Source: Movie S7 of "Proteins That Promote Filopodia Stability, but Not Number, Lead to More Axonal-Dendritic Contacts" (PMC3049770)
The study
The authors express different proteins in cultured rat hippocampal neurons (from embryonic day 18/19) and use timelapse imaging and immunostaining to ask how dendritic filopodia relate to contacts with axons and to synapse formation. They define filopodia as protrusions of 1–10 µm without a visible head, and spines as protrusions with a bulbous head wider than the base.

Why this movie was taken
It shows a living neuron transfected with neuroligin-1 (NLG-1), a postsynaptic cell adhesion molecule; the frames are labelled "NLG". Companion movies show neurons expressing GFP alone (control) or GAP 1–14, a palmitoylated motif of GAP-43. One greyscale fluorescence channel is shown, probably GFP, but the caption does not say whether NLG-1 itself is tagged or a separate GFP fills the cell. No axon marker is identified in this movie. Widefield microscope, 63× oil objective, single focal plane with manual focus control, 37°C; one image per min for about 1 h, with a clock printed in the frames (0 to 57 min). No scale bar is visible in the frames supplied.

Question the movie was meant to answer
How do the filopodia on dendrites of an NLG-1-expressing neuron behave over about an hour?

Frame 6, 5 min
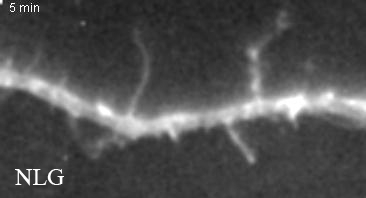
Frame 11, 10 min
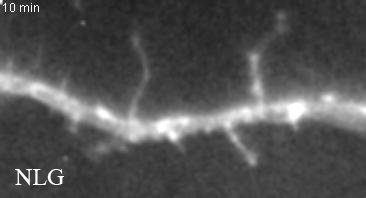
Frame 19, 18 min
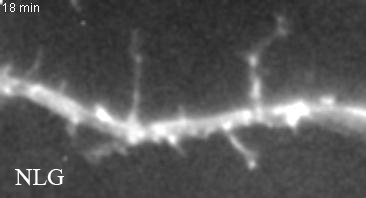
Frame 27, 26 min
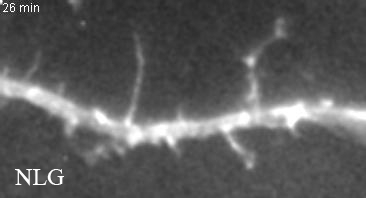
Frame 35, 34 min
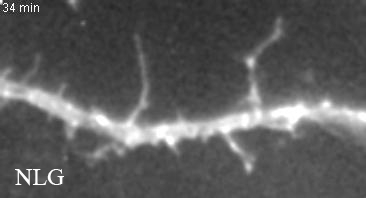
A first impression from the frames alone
The apparent straightening and re-bowing may be a bent filopodium turning about its own axis. In the frames, the filopodium is bowed at 10 min, almost straight at 18-19 min and bowed to the same side again from 21 min, while its base and tip stay nearly in place. Losing slack with both ends fixed is hard to explain by pulling or shortening. It is what a single focal plane would show if the bow swung towards or away from the objective and back. In other cells, filopodia are known to twist, buckle and rotate through actin and myosin activity. The inference is that this dendritic filopodium makes a partial turn lasting a few minutes. The bright bead at the bend would then be a segment seen end-on rather than a swelling. The notes considered only tension, bundling and rearward flow.

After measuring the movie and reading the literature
Dendritic filopodium unbends briefly; rotation is not shown
One thin protrusion on one nerve cell branch lost its bend over about seven minutes and bent again within a minute; a single focal plane cannot show whether it turned, and the slight blur while straight is less than a full swing out of focus should give.

What would settle this, a three-dimensional trace of the filopodium, cannot be had from a single focal plane. What follows concerns one filopodium and one near-complete straightening.

The shape change is real. With dendrite drift removed, the shaft's bow is 10-11 px in frames 4-12, falls stepwise to about 2 px in frames 19-21 (18-20 min), and returns to 7 px, on the same side, within one frame (seen). Neighbouring protrusions keep their form.

Did it turn about its own axis? I ran the reader's own focus test. The middle of the shaft was blurrier while straight (sigma 3.38 px, against 2.88 before and 2.87 after), while the proximal shaft was not (3.11 px). That favours some depth movement. Two results speak against a full swing. The blur corresponds to about 0.25-0.3 µm of defocus, whereas the lost bow is roughly 0.6-0.85 µm, although this depends on a pixel size I could not verify. And of four low-bow episodes, only this one showed mid-shaft-specific blur, though the other three were only partial straightenings.

Two supporting arguments fail. First, slack: only about 4 px of projected length disappears, roughly 0.3-0.4 µm, small beside the reported motility of 0.21 µm per min and no larger than the uncertainty of the faint tip. Shortening or slight end movement is therefore an easy alternative, though not demonstrated. Second, the bead: it persists when the shaft is straight, and shifts distally at about 2.4 px per min (shuffle p = 0.001, one bead). By geometry, the apex of a bow pointing along the optical axis is not seen end-on. A swelling or cargo is likelier.

The point of greatest curvature also relocates, distally in frames 14-20 and to near the base by frames 34-37, though it was already mid-to-distal in several early frames. A moving bend suits a flexing shaft better than one rigid bow rotating.

In 1 of 4 other movies opened, the GFP control S6, one filopodium repeatedly straightens and bends to the same side, but with a moving tip. The other three were only sampled by eye.

I found nothing in the source paper on shaft bending or rotation. The nearest paper opened shows kinks and waves travelling along hippocampal growth-cone filopodia; twisting and 3D rotation are known elsewhere. What remains new is one more example of flexing, in a dendritic filopodium, with its cause untested.

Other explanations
1. Full rigid swing of the bow in depth (reader's idea): about 8%. Tests needed: (a) 3D trace, not possible; (b) focus while straight, run; (c) true pixel size, not established. 
For: mid-shaft wider while straight (3.38 px, against 3.03 in flanking frames; peak 31 against 38) with the proximal shaft unchanged (3.11 against 3.18); bow size correlates with mid-minus-proximal width, rho -0.52, frames 4-58, and with mid width in frames 16-30, rho -0.59 (frames are not independent). 
Against: about 8 px of lost bow is about 0.6-0.85 µm at 0.07-0.10 µm/px; an NA 1.4 model predicts sigma 4.4-5.5 px and peak 0.5-0.63 already at 0.5 µm; data fit about 0.25-0.3 µm. This rests on pixel size: near 0.035 µm/px the two would agree, though that would make the filopodium only about 2.8 µm long. Focus midway would halve the needed defocus, but the proximal shaft should then blur. Of 4 low-bow episodes, mid-shaft-specific widening was found in 1 (19-21); in 24-25 the proximal shaft widened equally (3.54 against 3.09), and 42-43 and 47 showed almost none. These later episodes are only partial straightenings. Bow size against mid width over frames 4-58 is weak (rho -0.22).
2. Partial twist or tilt plus in-plane flexing: about 20%. Allowed by the modest blur; not separable from 3D wobble.
3. Drift or refocusing artefact for the shape change: under 5%; neighbours keep their form. Refocusing does confound widths (frames 12-15).
4. Bead as an end-on segment: disfavoured. It persists when the shaft looks straight; at the apex of a bow pointing along the optical axis the shaft lies parallel to the focal plane, and limbs tilted about 13 degrees would brighten only about 3% (geometry). A distally shifting swelling or cargo fits better: 2.4 px/min in frames 10-20, shuffle p=0.001; without frame 11 p=0.0035; in frames 9-18 p=0.023 at 1.8 px/min. N = 1 bead.

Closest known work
Nearest: PMC9068697 (opened): rat hippocampal growth-cone filopodia bend, kink and carry waves along the shaft where cofilin-rich and fascin-rich actin meet. Same: a bend that moves along a neuronal filopodium. Different: growth cone, 3 s frames, actin and cofilin markers.
PMC8960877 (opened): filopodia of several cell types rotate, buckle and coil over minutes through twist in the actin shaft, with z-stacks and 3D tracks. Different: real 3D evidence; no dendritic filopodia in the passages read.
PMC5736583 (opened): 3D right-screw rotation of hippocampal growth-cone filopodia; says single-plane tracking could not reveal the 3D motion.
PMC3788765, PMC7544189 (search abstracts only, not opened): motile dendritic filopodia.
Left as new: only that one dendritic filopodium straightened and re-bowed to the same side within about 10 min.

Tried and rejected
The first two tracings gave unreliable tips and lengths; bow and length now use fixed shaft limits, and tip-based length claims were dropped. A first bead shuffle test with 60 shuffles was replaced by 2,000. Automatic S6 lengths fail where the tip touches its neighbour (115-120 px) or focus is lost (frames 49, 51, 52) and were ignored. Pixel size could not be verified: 0.07-0.10 µm/px is inferred from optics with an assumed camera pixel and an eye comparison of Movie S3 with the Fig. 3A bar.

